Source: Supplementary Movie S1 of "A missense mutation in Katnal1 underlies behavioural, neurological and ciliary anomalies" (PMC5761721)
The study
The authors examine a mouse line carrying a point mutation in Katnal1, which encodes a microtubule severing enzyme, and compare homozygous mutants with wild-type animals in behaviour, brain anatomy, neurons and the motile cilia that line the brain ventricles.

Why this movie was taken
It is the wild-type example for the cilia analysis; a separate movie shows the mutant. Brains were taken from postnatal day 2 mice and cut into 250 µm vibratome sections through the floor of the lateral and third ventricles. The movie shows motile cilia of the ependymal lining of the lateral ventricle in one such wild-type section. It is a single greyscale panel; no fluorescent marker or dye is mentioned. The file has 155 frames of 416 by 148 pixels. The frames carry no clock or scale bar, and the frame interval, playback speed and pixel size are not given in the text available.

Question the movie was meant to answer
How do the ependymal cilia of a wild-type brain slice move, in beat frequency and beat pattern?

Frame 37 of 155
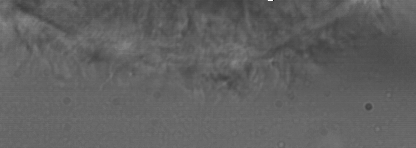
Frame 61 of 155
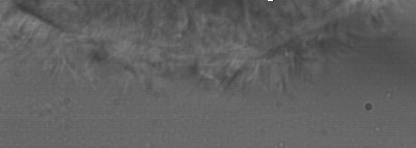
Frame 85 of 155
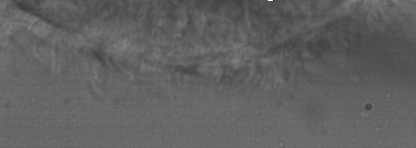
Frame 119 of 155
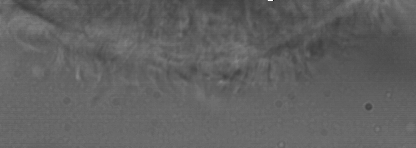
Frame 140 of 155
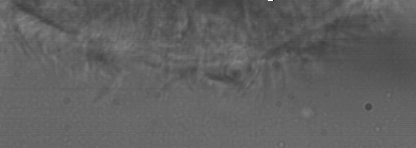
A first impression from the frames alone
Free bodies seem to travel faster when nearer the ciliated wall, which favours ciliary pumping over a bath current. By rough reading of the contact sheets, a pale sphere close to the cilia at 119 crosses about 5% of the field width per frame until 124, then about 3% once farther out (124–133). The large sphere, passing farther from this flank, covers about 3–4% per frame (58–67). A dark body farther out still covers about 2–3% (146–155). A passive current over a stationary wall should be slowest near it, whereas flow driven by cilia should be fastest near their tips. The notes treated speed as uninformative because they considered only changes along the path. Body size, focal depth, contour and the identity of the sphere between 119 and 124 remain uncertain.

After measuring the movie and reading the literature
Debris speed near cilia shows no clear rule
Beside the beating cilia of one mouse brain slice, three of five debris particles near the ciliary tips drifted faster than most particles farther out and two drifted slower, so the movie does not show that speed rises towards the wall, a rule already published for other ciliated tissue.

The claim that debris travels faster nearer the ciliated wall, and so reveals ciliary pumping, needs a speed-distance relation and a stopped-cilia control. The control does not exist for this movie, and the relation is not established.

The first reader's numbers are right. The pale sphere is one body, crossing 5.0% of the field per frame at the tips, 3.0% at 126-133 and 2.3% later; the cell covers 3.4% and the dark body 2.4%. Tissue and camera are still.

The generalisation fails on counting. Of five bodies near the tips, three on the left flank moved at about 14-21 px/frame, above the left far median of 10.8, and two at the bulge and its lee were the slowest tracked, at 5.0 and 6.9. Together they do not differ from 17 far segments (p 0.59). Among the far segments speed does not fall dependably with distance (rho -0.28, p 0.27). The left flank has too few bodies to exclude a decline, and omitting repeated bodies makes the trend stronger without reaching significance (rho -0.45, p 0.09). The cell, 33 px out, was as fast as a dot beside the tips.

What remains is a left-flank contrast of three near against nine far segments: p 0.009-0.018, 0.012-0.024 with the sphere removed from the far group, and 0.044-0.089 without the sphere. It was chosen after seeing the data. Only the sphere moves faster than any comparable stretch of far track (0 of 58 windows), and it does so inside the ciliary layer, where a cilium may simply push it.

I infer, at about 0.55, that cilia speed up what enters their layer on this flank. Whether they drive the wider rightward stream is untested; a bath current explains it about as well. Bodies change focus, and successive frames are uncorrelated in the cilia, so depth, stroke direction and true speed are unknown. The three mutant movies hold no usable free bodies.

The source paper's cilia figure and the text and supplement passages read contain no flow measurement. The principle is published: flow is fast near beating cilia of rat ventricular explants, declines with distance and is absent on the non-ciliated side (PMC10442439), and beads nearest nasal ciliated edges are fastest (PMC5510807).

Verdict: numbers confirmed, rule not shown, mechanism undecided, principle already known. Tracer beads before and after arresting cilia, with timed frames, would decide.

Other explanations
1. Bath or thermal current, with cilia only kicking bodies inside their layer. FOR: all tracked bodies drift rightward; no demonstrated decline over d 29-85; pre-warmed medium in a chamber slide. AGAINST: nothing decisive. About 0.4.
2. Contour and region. FOR: both slow near-tip bodies are at the bulge and lee; left far mean 11.0, right 9.9. AGAINST: left near and left far share a flank. Contributor, about 0.5, not exclusive.
3. Depth of bodies. FOR: several go in and out of focus, so in-plane distance is not distance to the wall; the defocused shadow is slow. AGAINST: sharp and blurred far bodies have similar speeds. Contributor, about 0.4.
4. Few bodies and pulsatile or uneven steps. FOR: ball and dot speeds occur in some far windows (3 of 125, 7 of 91, 2 of 58); strobed frames. AGAINST: the sphere's 21.0 occurs in 0 of 58. As the whole cause, about 0.2.
5. Mis-identified sphere: rejected by frame-by-frame inspection.

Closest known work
Nearest: PMC10442439 (opened at passages). Postnatal rat ventricular-wall explants with tracer beads: flow 22 µm/s near beating cilia, greatly diminished at 300 µm, and not detected on the non-ciliated side. Same principle in ependyma, with a non-ciliated control; differs in species (rat), calibration and beads.
PMC5510807 (opened): side-view nasal ciliated edges, 195 beads, fastest nearest the edge, parabolic profile, significant near/far difference. Same geometry and test; differs in tissue.
PMC5510810 (abstract only): companion model.
PMC11870595 (opened): bead microflows on lateral ventricle walls follow local ciliary domains; no speed-distance profile in the passages read.
PMC7790191 (opened): no match for a distance profile.
Left as new: at most an uncalibrated contrast between 3 fast and 2 slow near-tip bodies in one mouse slice.

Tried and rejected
Automatic linking that included the ciliary band gave hundreds of false tracks. A stricter linker split the cell's halo into many tracks. A first shortest-path tracker jumped into the cilia; it was rerun with cilia masked and checked by eye. The automatic track of the defocused shadow partly sat on or left the frame edge, so it is a rough number. My first draft called the far profile flat; the bootstrap on the left flank does not justify that. It also gave p 0.009-0.018 with the sphere in both groups; removing it weakens the contrast. Beat direction and frequency could not be recovered.

